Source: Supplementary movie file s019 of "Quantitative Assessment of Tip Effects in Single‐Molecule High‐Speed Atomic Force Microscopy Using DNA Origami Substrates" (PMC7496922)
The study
The authors use triangular DNA origami carrying biotin (one single biotin in the centre of each of the three trapezoids, and a pair of biotins in one corner of each) to follow streptavidin binding while varying the scan settings of a high-speed atomic force microscope (HS-AFM). It is a cell-free system: origami lie on mica in an excess of streptavidin, after at least 1 h of incubation.

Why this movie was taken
It is one of a series recorded at different line rates and set point ratios. The frame spacing of about 7.3 s fits 512 lines at 70 Hz; the set point ratio of this file is uncertain (0.7, 0.8 or 0.9). Free amplitude 3.3 nm. There is one panel, about 1 × 1 µm, without fluorescent markers; the false colour presumably shows height, brighter being higher. Bound streptavidin appears as small spots on the triangles. Printed clock 7 to 606 s; scale bar 200 nm.

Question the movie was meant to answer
How does the occupancy of single- and paired-biotin sites by streptavidin behave during about 10 min of continuous scanning at these settings?

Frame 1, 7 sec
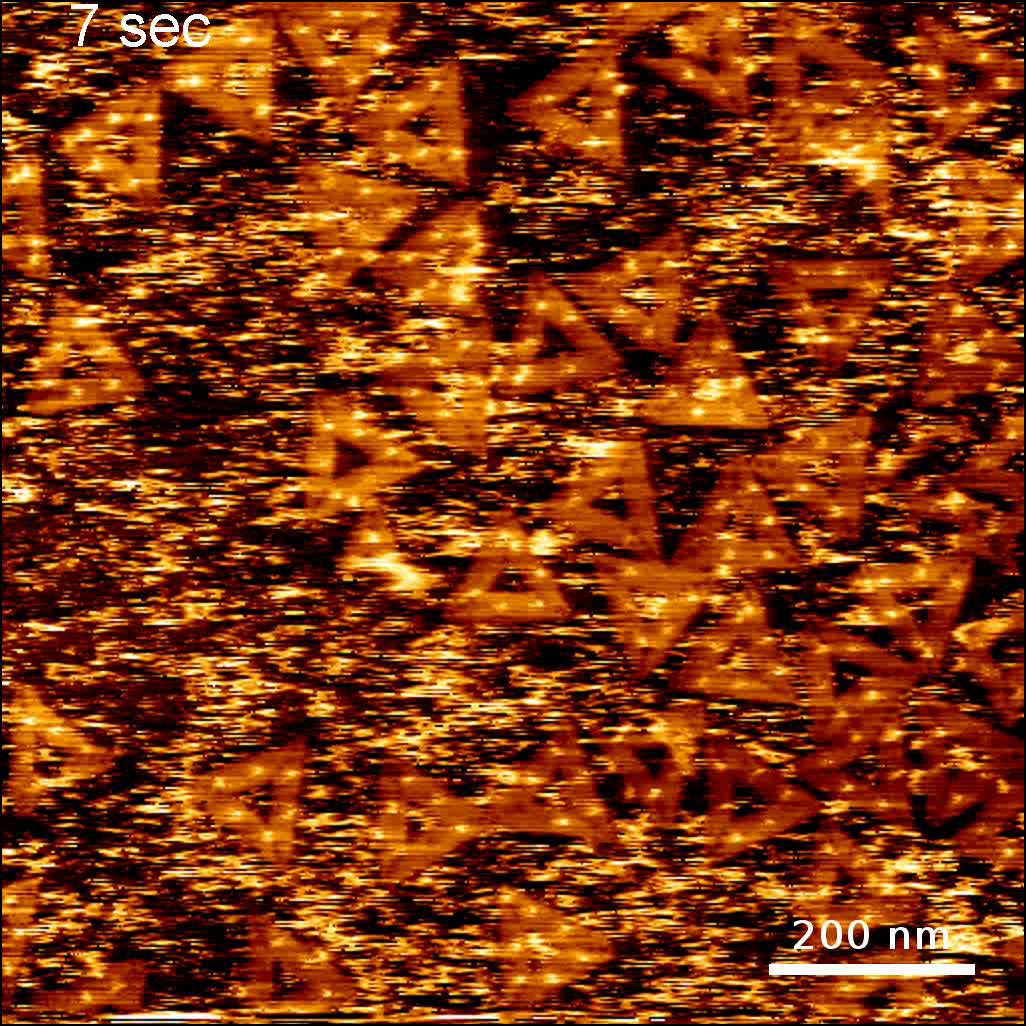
The system is a test of one of the tightest non-covalent bonds in biology, held on a DNA scaffold. Each origami folds from three trapezoids into a flat triangle about 120 nm across, carrying a lone biotin in the middle of each trapezoid and a biotin pair in one corner of each. Streptavidin, a tetramer of about 5 nm with four pockets, can grip a lone biotin through one pocket, while a pair may let it hold on through two. With excess protein and at least an hour of incubation, binding should be near its plateau. The experiment probes whether the tapping tip pulls protein off, and whether free streptavidin refills the sites.

At 7 s most scaffolds look intact and lie flat: many triangles show sharp edges and an open centre, crowded and partly overlapping toward one side of the field. Most carry several compact raised spots on their arms and near corners, as expected for bound streptavidin, though not every expected site is clearly occupied. The mica between them is covered with short streaks, probably loosely adsorbed streptavidin that moves between successive scan lines, a nearby reserve for rebinding. A few irregular tall patches may be protein clumps or folded origami. One frame cannot separate empty sites from momentarily missed ones, nor show how firmly a scaffold is held.

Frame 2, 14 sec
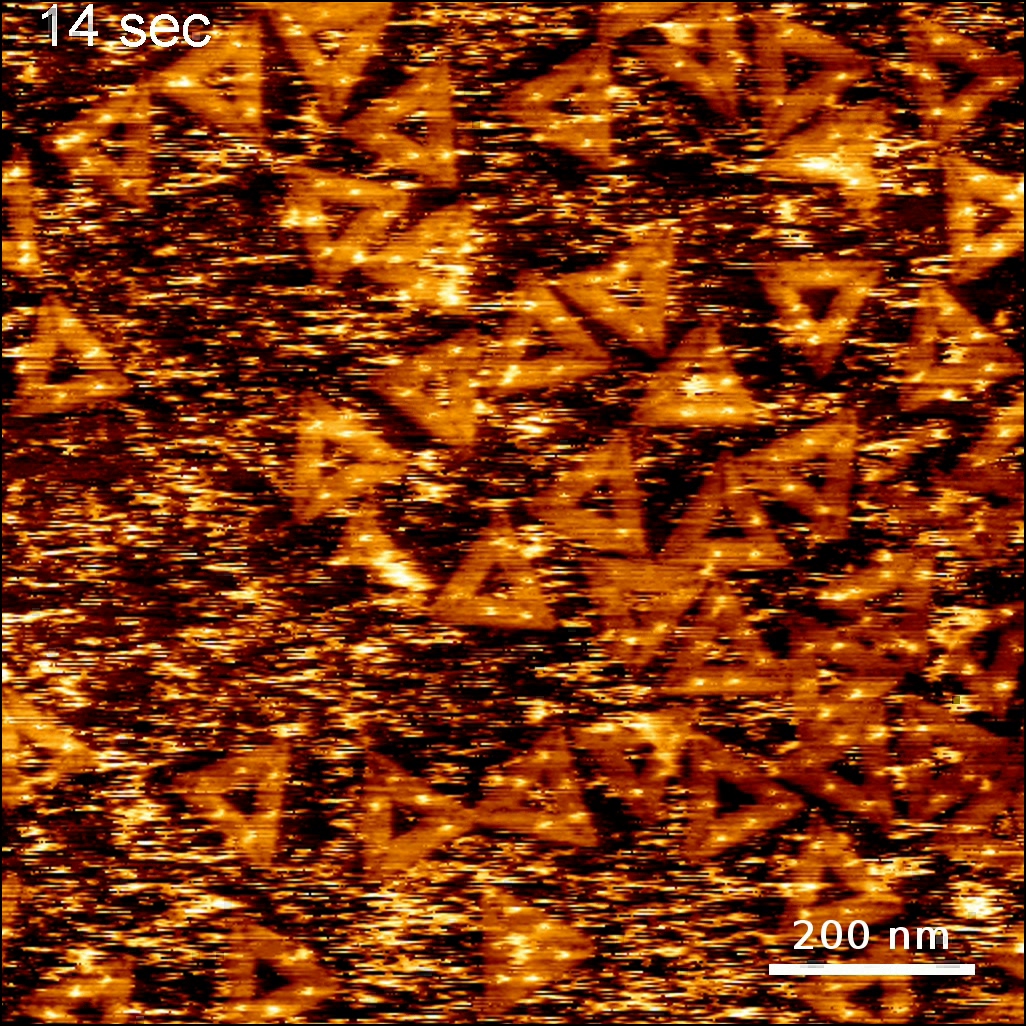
The scaffolds stay put and streptavidin stays bound on most of them after another full pass of the tip. All the triangles share one small sideways shift, which is stage drift rather than origami sliding on the mica, and most raised spots can be matched on the same arms. A few differ: one isolated triangle in the sparse area seems to lose a corner spot, and its neighbour shows a clearer spot on one arm. These could be loss and capture of streptavidin, but two frames cannot exclude missed detection.

The material between the origami behaves quite differently. Its streaks rearrange completely within about 7 s, supporting a mobile, weakly held protein layer. One tall patch beside a triangle apex is gone and another appears on mica near the scale bar, so some clumps are probably loosely attached. The tall ridge beside the isolated central triangle persists, which fits a folded or damaged origami better. Several triangles now show sharper outlines and open centres, probably through steadier tip tracking.

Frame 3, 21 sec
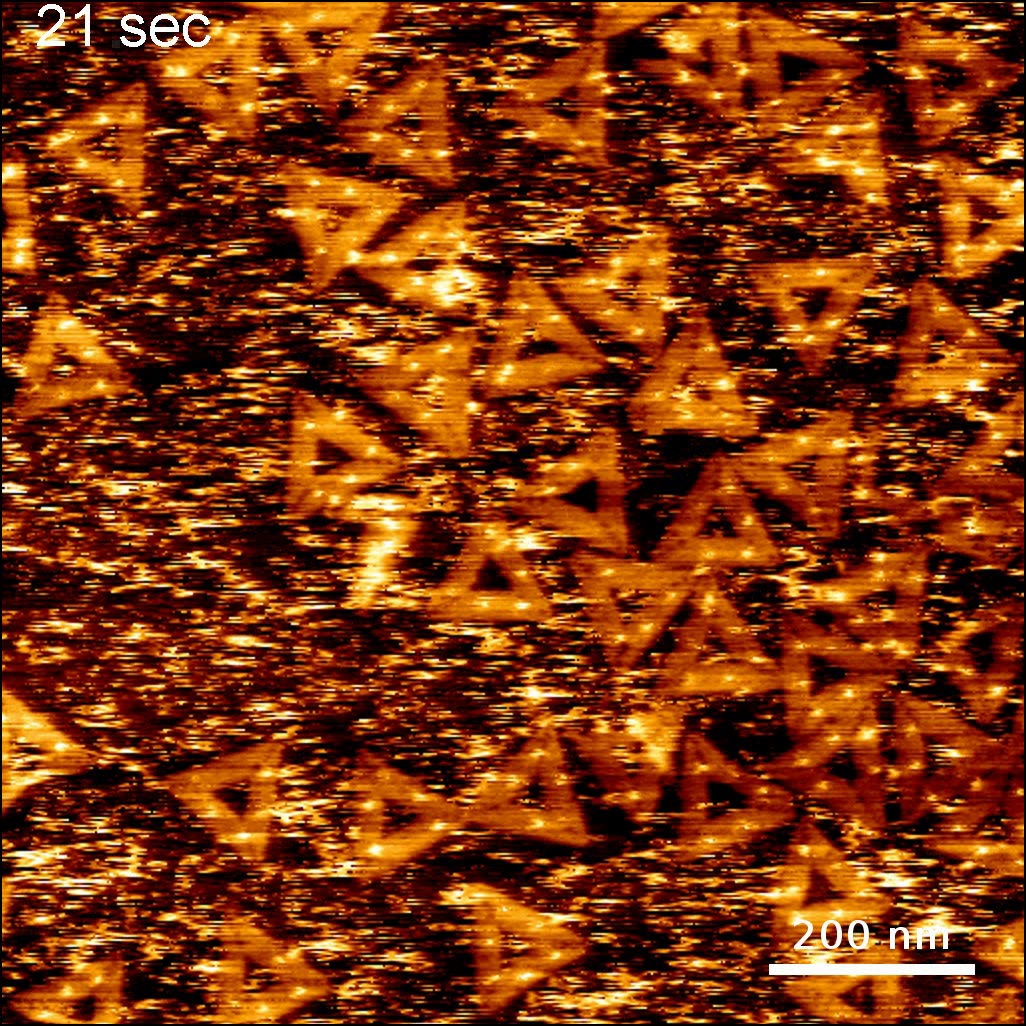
The origami stay anchored while a poorly attached object swings round. The tall ridge beside the isolated central triangle pivots from a diagonal to a nearly upright orientation and pulls away from that triangle, whose outline hardly changes. It remains roughly 100 nm long, close to one origami side, so a folded or damaged origami held by few contacts remains likely. The tip probably pushed it, though it could have detached and resettled. This corrects the impression that it was fixed.

Most streptavidin spots persist. In the sparse area, one triangle now carries a strong spot near a corner where none was clear at 14 s, a candidate capture of streptavidin from the mobile layer. Its neighbour keeps its lower corner spot, while another on an inner arm edge is no longer distinct, a possible loss. Both need later passes to confirm. The clump near the scale bar has gone, consistent with weak attachment.

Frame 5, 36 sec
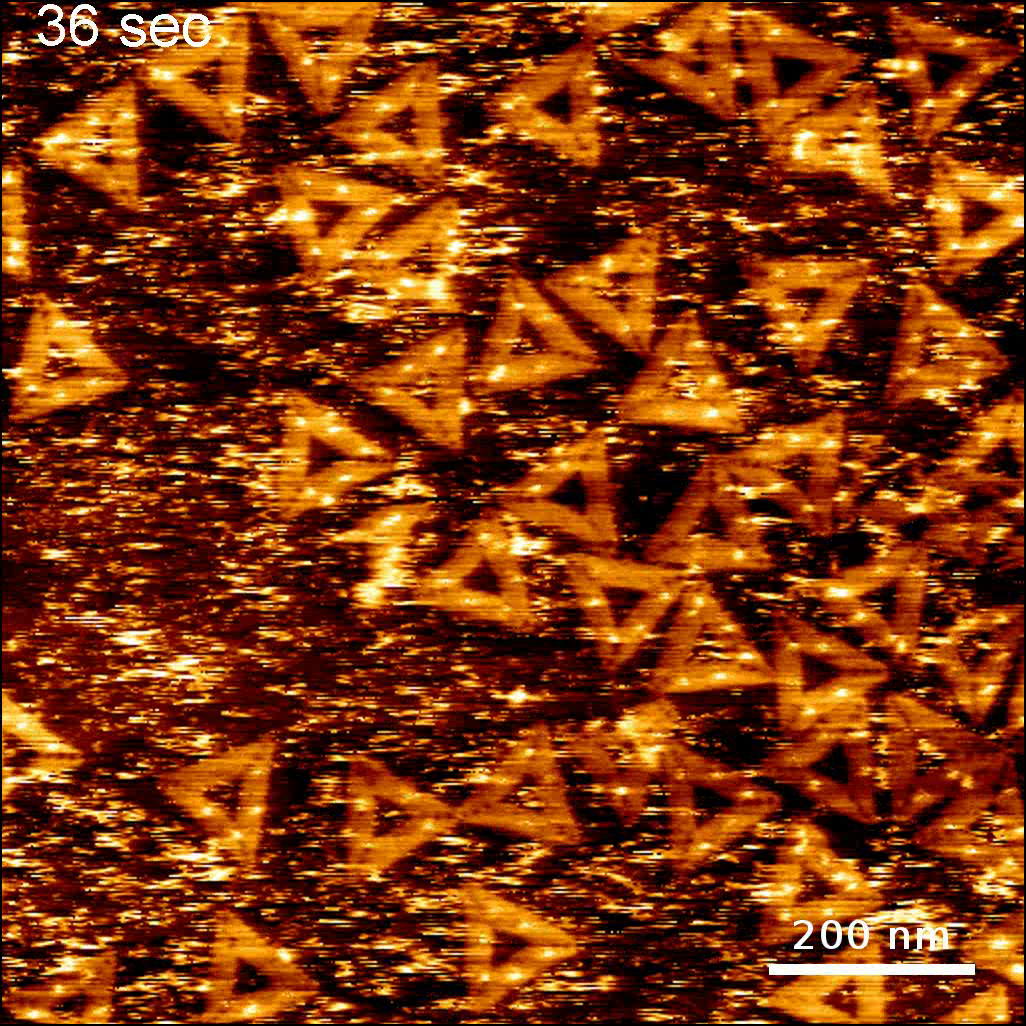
Not every origami is locked to the mica: one intact triangle, just beside the tall ridge, turns slightly clockwise between 29 and 36 s. Its base tilts while neighbouring triangles keep their orientation, so drift cannot explain it. Few or weak contacts with the mica probably let the tip push it round, which qualifies the earlier view that the scaffolds are all firmly anchored. The spots along its base and a tall patch on its flank near the apex turn with it, so streptavidin stays on the scaffold while the scaffold slips.

The ridge also changes form. By 36 s it shows a flatter, origami-height flap at its upper end with the tall part extending below, strengthening the case for a folded or damaged origami that is partly opening.

On steadier triangles nearby, a strong corner spot and a spot on an outer edge survive each successive pass, as expected for stably held streptavidin. The mobile layer keeps rearranging, and a tall patch on one crowded pair of triangles spreads along their lower side, consistent with loosely attached protein.

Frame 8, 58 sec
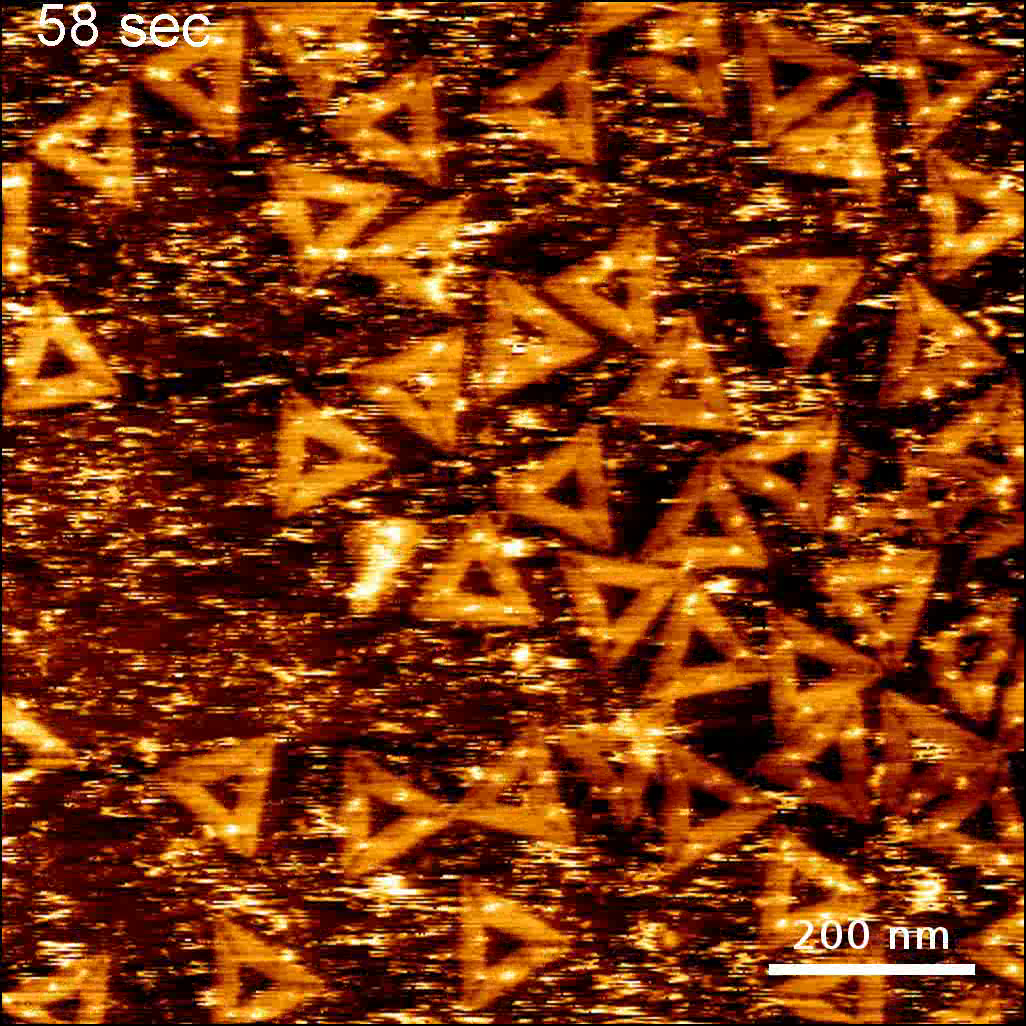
Several origami are rocking on the mica rather than staying locked to it. The triangle beside the tall ridge keeps its clockwise tilt for two more passes, then swings back by 58 s until its base is nearly level, so the turn noted at 36 s was reversible. In the crowded region another triangle turns clockwise over these passes, while one near the centre turns slightly the other way. Opposite turns among steady neighbours rule out drift. Weak, exchangeable contacts between DNA and mica, probably ion-mediated, would let the tip nudge a scaffold without removing it.

Streptavidin is not held equally everywhere. A triangle below the ridge keeps spots on two arms through these passes, but the triangle beside the ridge loses the lone-biotin spot on its right arm around 58 s. The corner spot that looks strong at 58 s on its sparse-area neighbour needs confirmation.

Tall material over two crowded pairs has largely cleared, exposing flat DNA and fitting loosely attached protein. The ridge is compact again, its flap no longer distinct, so its opening did not progress.

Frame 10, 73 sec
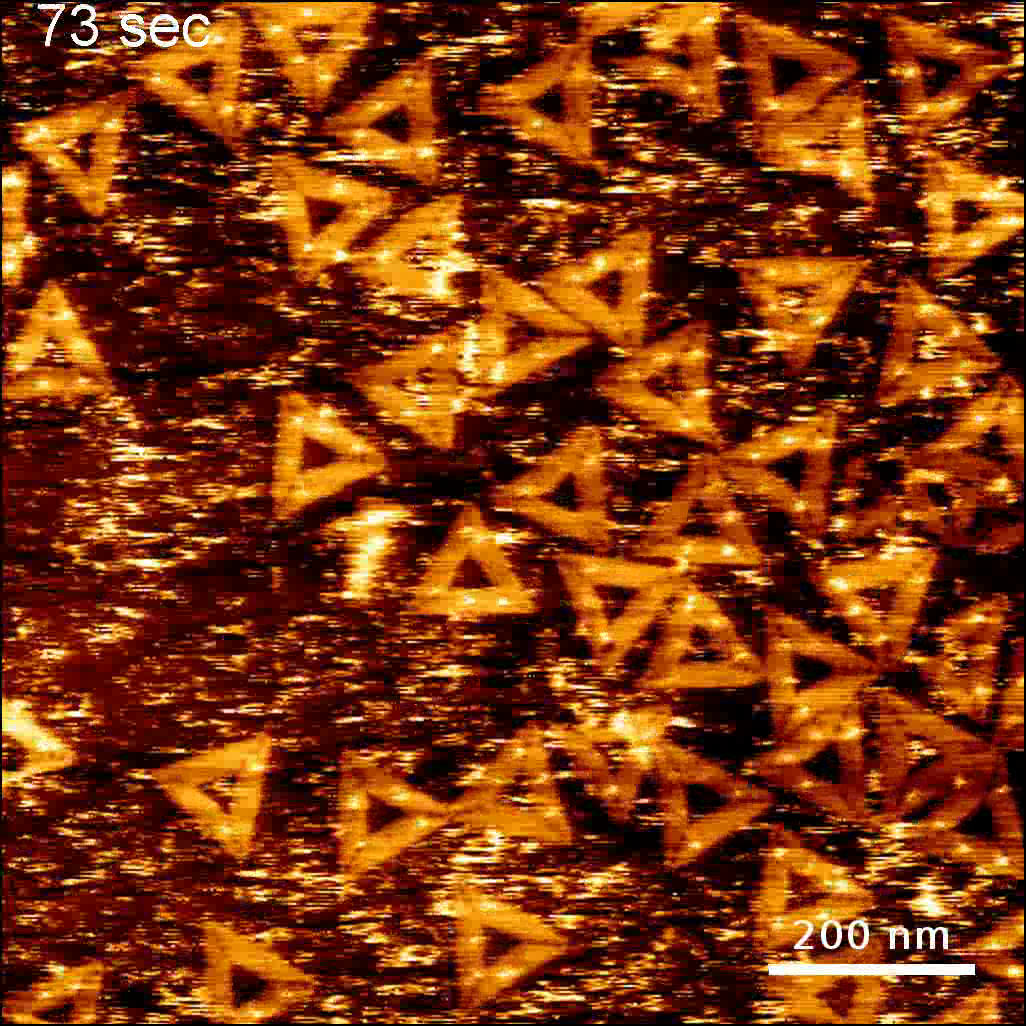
Lone-biotin sites are now losing streptavidin while scaffolds slip abruptly. Across 18 well-followed triangles, spots fill about 66% of lone positions in the first 30 s but about half by 73 s, while paired corner positions stay near 75%. Because the paired spots remain just as clear, poorer imaging cannot explain the difference. A lone biotin can use only one pocket of the tetramer, so a single broken bond frees the protein.

Scaffold rotation also spreads. The central triangle that pointed upward holds its orientation at 65 s, then turns clockwise by roughly 20° within the next pass, and an isolated triangle near the clock does much the same. Their neighbours mostly keep their orientation, so these are local slips. Probably several DNA–mica contacts fail almost together under the tip and re-form at once, as both triangles stay intact and adsorbed.

The triangle below the ridge keeps spots on its arms, and the one beside the ridge still carries two along its base. The ridge persists beside its triangle, and a new tall patch between two central origami is probably loose protein.

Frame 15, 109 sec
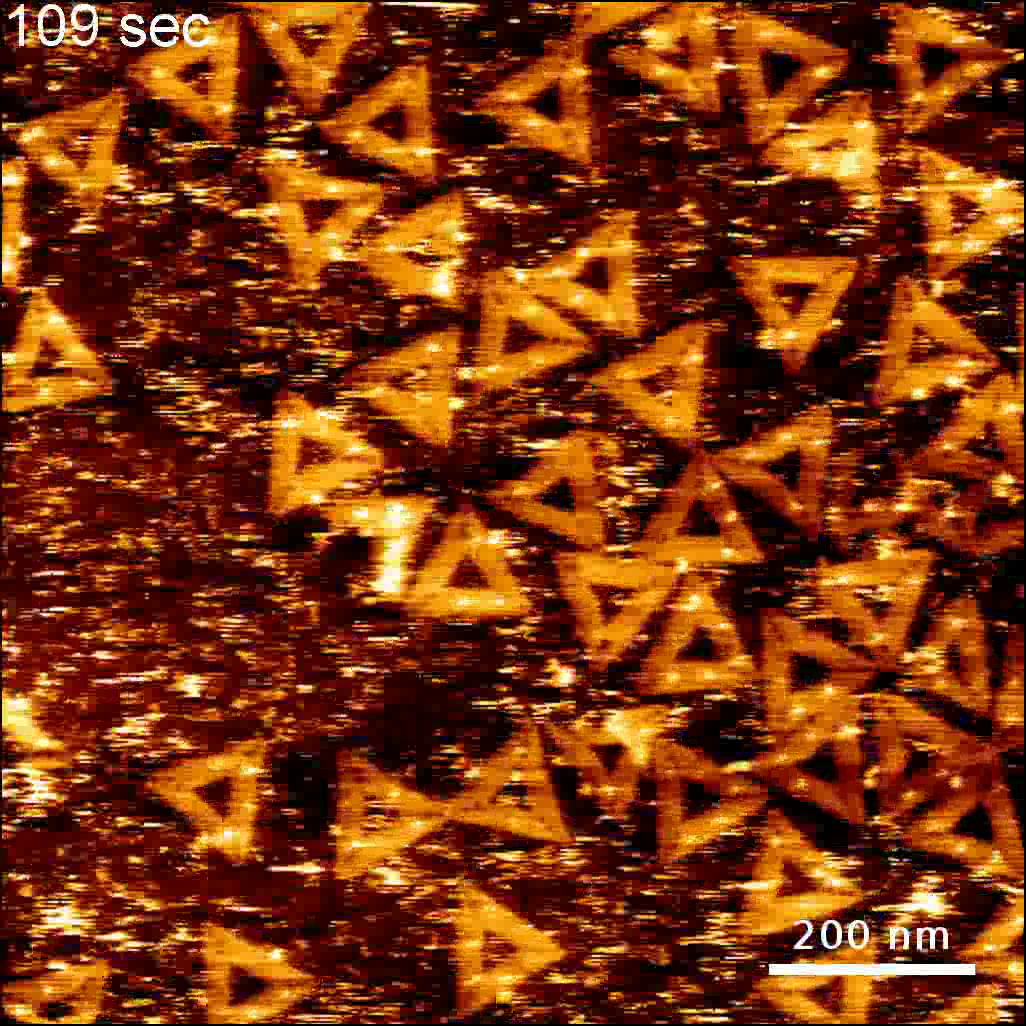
Most lone-biotin sites empty over this interval, the clearest change in streptavidin so far. On the 18 followed triangles, occupied lone positions fall from about half at 73 s to about 30% at 109 s, close to the 20–30% that random background produces, while paired corners still read 60–70%. Two-pocket attachment probably resists the tip because one bond can re-form before the other fails. Refilling also occurs: the upper-arm lone site of the isolated lower-left triangle, filled at 7–14 s and empty from 21 to 73 s, carries a spot in every pass from 80 s. Its lower-corner spot stays present throughout.

The damaged or folded origami takes a more lasting shape. The flap at the ridge's upper end reappears by 80 s and remains in every pass, giving a hooked form by 109 s, which revises the view at 58 s that its opening was not progressing. Part of the DNA sheet probably lies back on the mica while the rest stays folded or covered by protein.

The intact triangle beside it tilts clockwise again by 95 s and is almost level at 109 s, so its DNA–mica contacts slip and re-form. The tall patch between two central origami clears by 80 s, supporting loose protein.

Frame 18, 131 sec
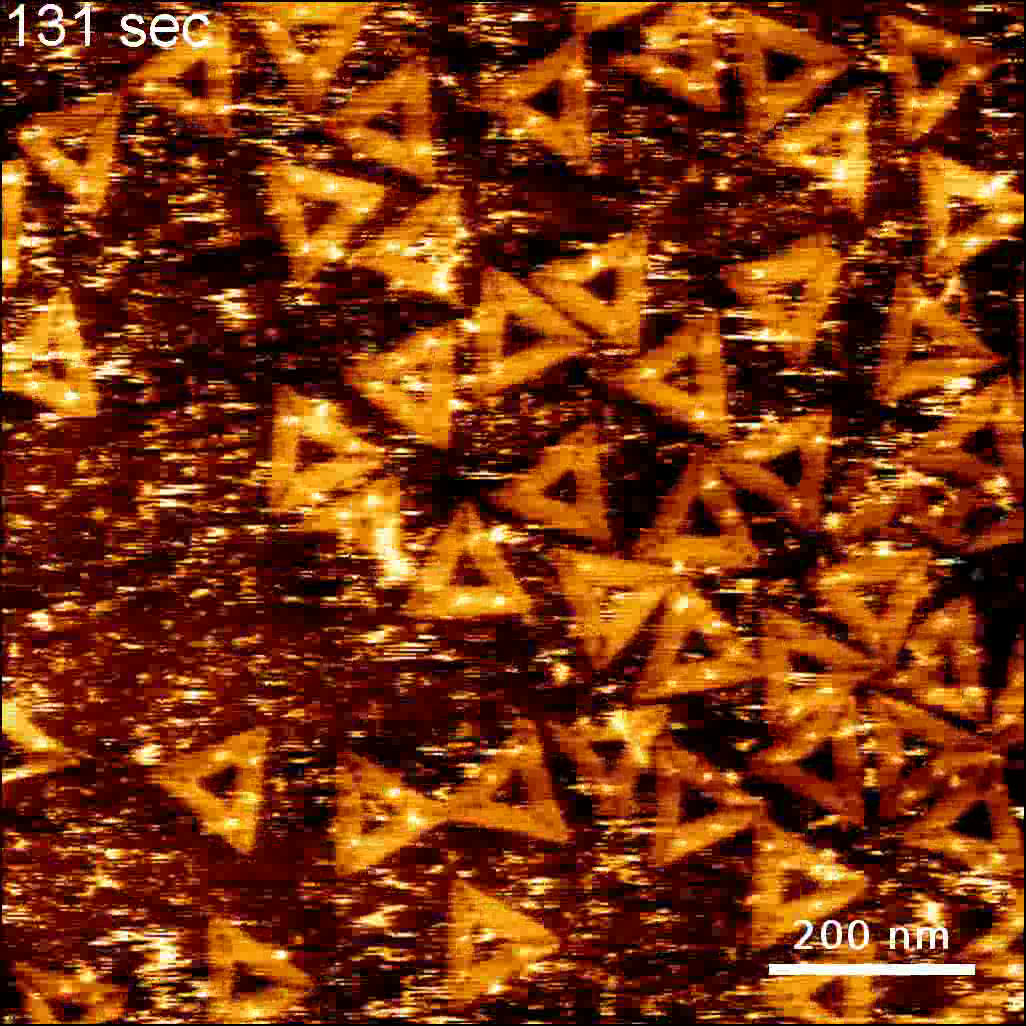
The scaffolds now slip in several places at once, and some move as well as turn. The upside-down triangle in the upper sparse area keeps its level top edge until 124 s, then turns counterclockwise by 131 s. The triangle at the left edge turns clockwise over the passes. Near the centre, one of a touching pair shifts away and opens a gap, while another moves roughly 20 nm. These differing directions again rule out drift. Probably the tip breaks the weaker DNA–mica contacts, which soon re-form, since the triangles remain intact.

The hooked origami holds its shape until 124 s, then its tall part leans over and its flap sits closer to the upper-left neighbour by 131 s, so it remains flexible or loosely anchored.

Streptavidin now sits mainly on paired corners. Most lone sites stay empty, but two spots remain along the base of the triangle beside that hook, and the isolated lower-left triangle keeps both its lower-corner spot and the refilled one on its upper arm. Tall material on an upper triangle thins, exposing its centre, which suggests loose protein.

